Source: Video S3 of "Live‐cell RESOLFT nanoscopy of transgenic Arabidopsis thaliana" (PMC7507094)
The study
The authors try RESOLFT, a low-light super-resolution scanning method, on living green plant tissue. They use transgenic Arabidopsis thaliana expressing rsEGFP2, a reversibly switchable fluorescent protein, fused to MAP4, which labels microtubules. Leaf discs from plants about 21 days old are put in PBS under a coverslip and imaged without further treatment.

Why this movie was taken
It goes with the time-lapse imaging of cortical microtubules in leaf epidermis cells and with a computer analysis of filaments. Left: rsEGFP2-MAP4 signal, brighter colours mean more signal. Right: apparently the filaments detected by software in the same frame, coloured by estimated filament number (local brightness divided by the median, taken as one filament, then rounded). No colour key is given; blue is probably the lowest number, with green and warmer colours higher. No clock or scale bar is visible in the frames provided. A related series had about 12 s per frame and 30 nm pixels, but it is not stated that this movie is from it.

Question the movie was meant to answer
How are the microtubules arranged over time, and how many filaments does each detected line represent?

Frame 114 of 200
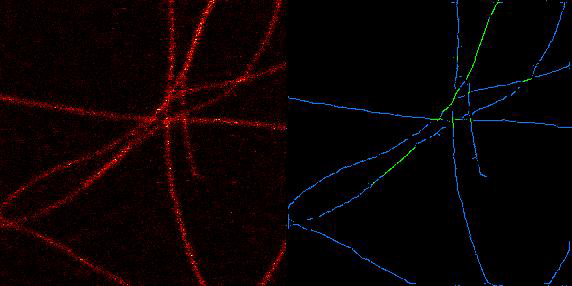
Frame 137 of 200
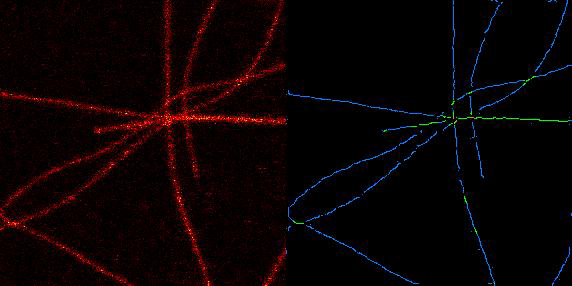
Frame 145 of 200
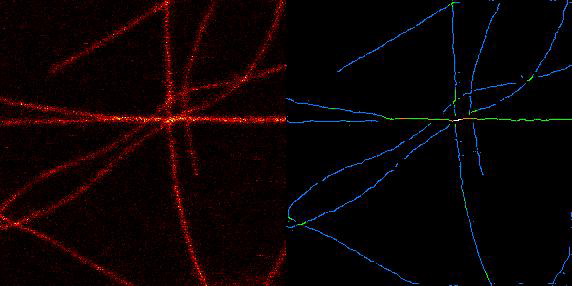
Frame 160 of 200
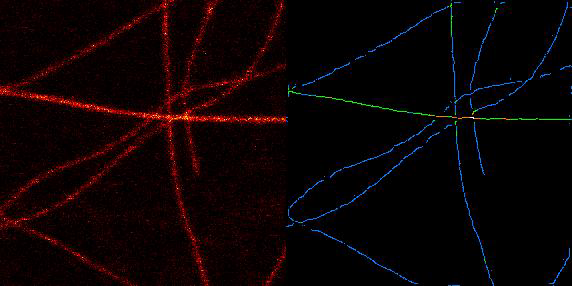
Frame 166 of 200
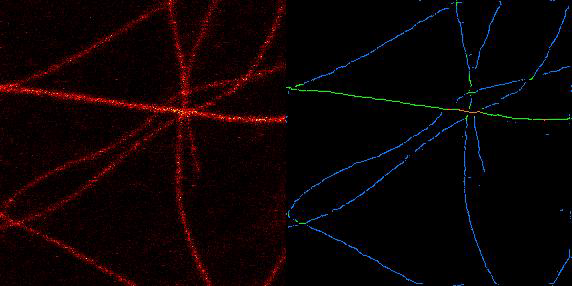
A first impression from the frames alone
Two already grown shafts zip together with a stalled, then fast-moving fork. Seen: a newcomer leaves the transverse microtubule at the crossing and grows separately to the left edge. The fork between the two shafts then moves outward, slows until about frame 152, and runs off the edge by frame 160. The shared stretch scores about two while the lower arm swings upward. Known: zippering is usually described as a growing tip bending onto a neighbour at a shallow angle. Here much of the joining happens behind the tip. Inference: adhesion works against shaft bending and membrane tethers, and the jump may mark a tether release. Fork motion might therefore report tether spacing. MAP4 fusion overexpression could supply the adhesion.

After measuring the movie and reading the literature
Two grown microtubules zip together behind the tip
In a living leaf cell, a microtubule that had already grown out at a shallow angle from its neighbour was drawn sideways onto it along its length; in this one event the meeting point held still for about nine frames and then ran off the field in about six.

What cannot be tested here comes first: no membrane marker, mutant, MAP4-free marker or wider field exists among these movies, so what pulls the shafts together and what held the fork are untested.

What is seen. In S3 (one event) a microtubule grows leftward along a transverse microtubule, leaves it near the central crossing at frame 133-136, and reaches the left edge by about frame 143. By frame 142 the stretch behind its tip has already begun to join. The visible fork then stays put in frames 144-152 (85.8 px, SD 2.1) and moves to 64, 44, 44, 52, 28 and 4 px in frames 153-158 (a check agrees). The lower shaft is not lost: it swings up as a continuous line, and signal stays roughly double. 'Slows' is better put as 'stands still, then goes in steps'. Contact below the resolution limit may have crept during the hold.

Reading. Joining behind the tip is best explained by sideways attraction, because the resident also bends toward the newcomer. The tether idea is weaker. The lower shaft's edge position was fixed during the hold, but a third microtubule reached the resident at the left edge at frame 148-149, the resident's edge shifted from 152, the fork advanced at 153, and the lower shaft's edge moved only at 154. A lone shaft also wandered about 10 px in frames 118-142 and stepped sideways at 15-16. I read the release as part of a lateral rearrangement near or beyond the field; a tether breaking or pinning by crossing microtubules is not excluded.

Repeats. Joining behind the tip recurs in S2 (frames 235-239), 1 of 2 other movies. The hold and jump does not recur: 0 of 2. S1 holds a nearly static fork.

Direction. The S3 resident grew left to right and stayed continuous in frames 25-142, while the newcomer grew right to left: an opposite-direction pair. Both S2 shafts grew left to right: a same-direction pair. With one of each, direction is not shown to matter, and no crosslinker is identified.

Paper and literature. Fig S4 shows this event but the text reports only co-aligned filaments counted by brightness. The nearest opened paper describes sideways alignment in yeast spindles; another ties lateral motion to cortex attachment in Arabidopsis. What is left as new is a tracked fork in the plant cortex; older zippering papers were not reachable.

Next: many such pairs in a wider field, with a tubulin marker and clasp-1, asking whether holds recur at fixed places. Times and lengths rest on Table S1, not a clock.

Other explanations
1. Lower arm depolymerises while another grows along the upper arm. Against: continuous swinging line, signal stays about double. About 3%.
2. Only a growing tip bends onto its neighbour. Against: the tip passed the left edge by about frame 143 and joining went on to 158. About 4% as the full account; tip events outside the field are unseen.
3. Lateral push by streaming or organelles. For: the lone resident moved about 10 px up and back in frames 118-142, and earlier it swept upward along much of its length and stepped visibly between frames 15 and 16 while a bright particle passed nearby. A lone shaft can therefore step without any partner. Against as sole cause: the pair stays joined to frame 200 while moving. Probably contributes.
4. Membrane tether holds, then breaks. For: the lower arm's edge position is fixed for ten frames, then jumps. Against: the resident shows no lasting fixed point on the left; the fork's first advance (153) precedes the lower arm's edge move (154); no marker; one event.
5. Crossing microtubules pin the fork. For: the diagonals cross at about x=140-150 and real contact may lie at about x=110-135. Against: the fork later leaves with the crossings unchanged. Not excluded.
6. Resolution. True contact during the hold is uncertain by 30-50 px, so a slow creep of contact under the resolution limit could pass as a hold. It cannot create the jump or the swing.

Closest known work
Nearest opened: PMC6533735 (passages). In fission yeast spindles, microtubules meet obliquely, then slide sideways and rotate into antiparallel alignment. Same: grown microtubules align sideways after contact. Differs: pivot at a pole, motor Cut7 implicated, no fork hold. Left as new: this in the plant cortex with the fork tracked, in one same-direction and one opposite-direction pair.
- PMC7507094 (opened): the same event in Fig S4, read as co-alignment only.
- PMC4715342 (opened, passages): Arabidopsis cortical microtubules; anchoring limits lateral motion; partial detachment and swinging of a growing end. No fork tracking.
- PMC7290007 (opened, passages): bundle signal in Arabidopsis; MAP65 'zippering' cited; no fork motion in the passages read.
- PMC3578873 (opened, only reference-list passages returned): MAP65 and growth in bundles in vitro.
- PMC5478281 (abstract only): axon shafts zip and unzip, adhesion against tension; mechanical analogue.
- PMC2555953: could not be opened. Older plant zippering papers are outside the searchable set, so shaft zippering may already be in print.

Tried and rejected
- Contact point from the 2-D fit: x=111 to 134 during the hold, with errors up to 11 px; only the threshold crossing is used.
- Adhesion energy from fork curvature: dropped, curvature poorly fixed and outside pulling likely.
- S1 peak-finding was noisy; used only for the static fork.
- Stalls at repeated cortical positions: none shown.
- Check of resident identity: in frames 25-142 the left arm is continuous (no gap over 6 px). The same band is empty in frames 1-14 only because the filament then lay lower; it is seen growing rightwards in a check.
- Results against the reading: no hold-then-jump in S1 or S2; joined-pair intensity scatters from 870 to 1320; a lone shaft also steps sideways.

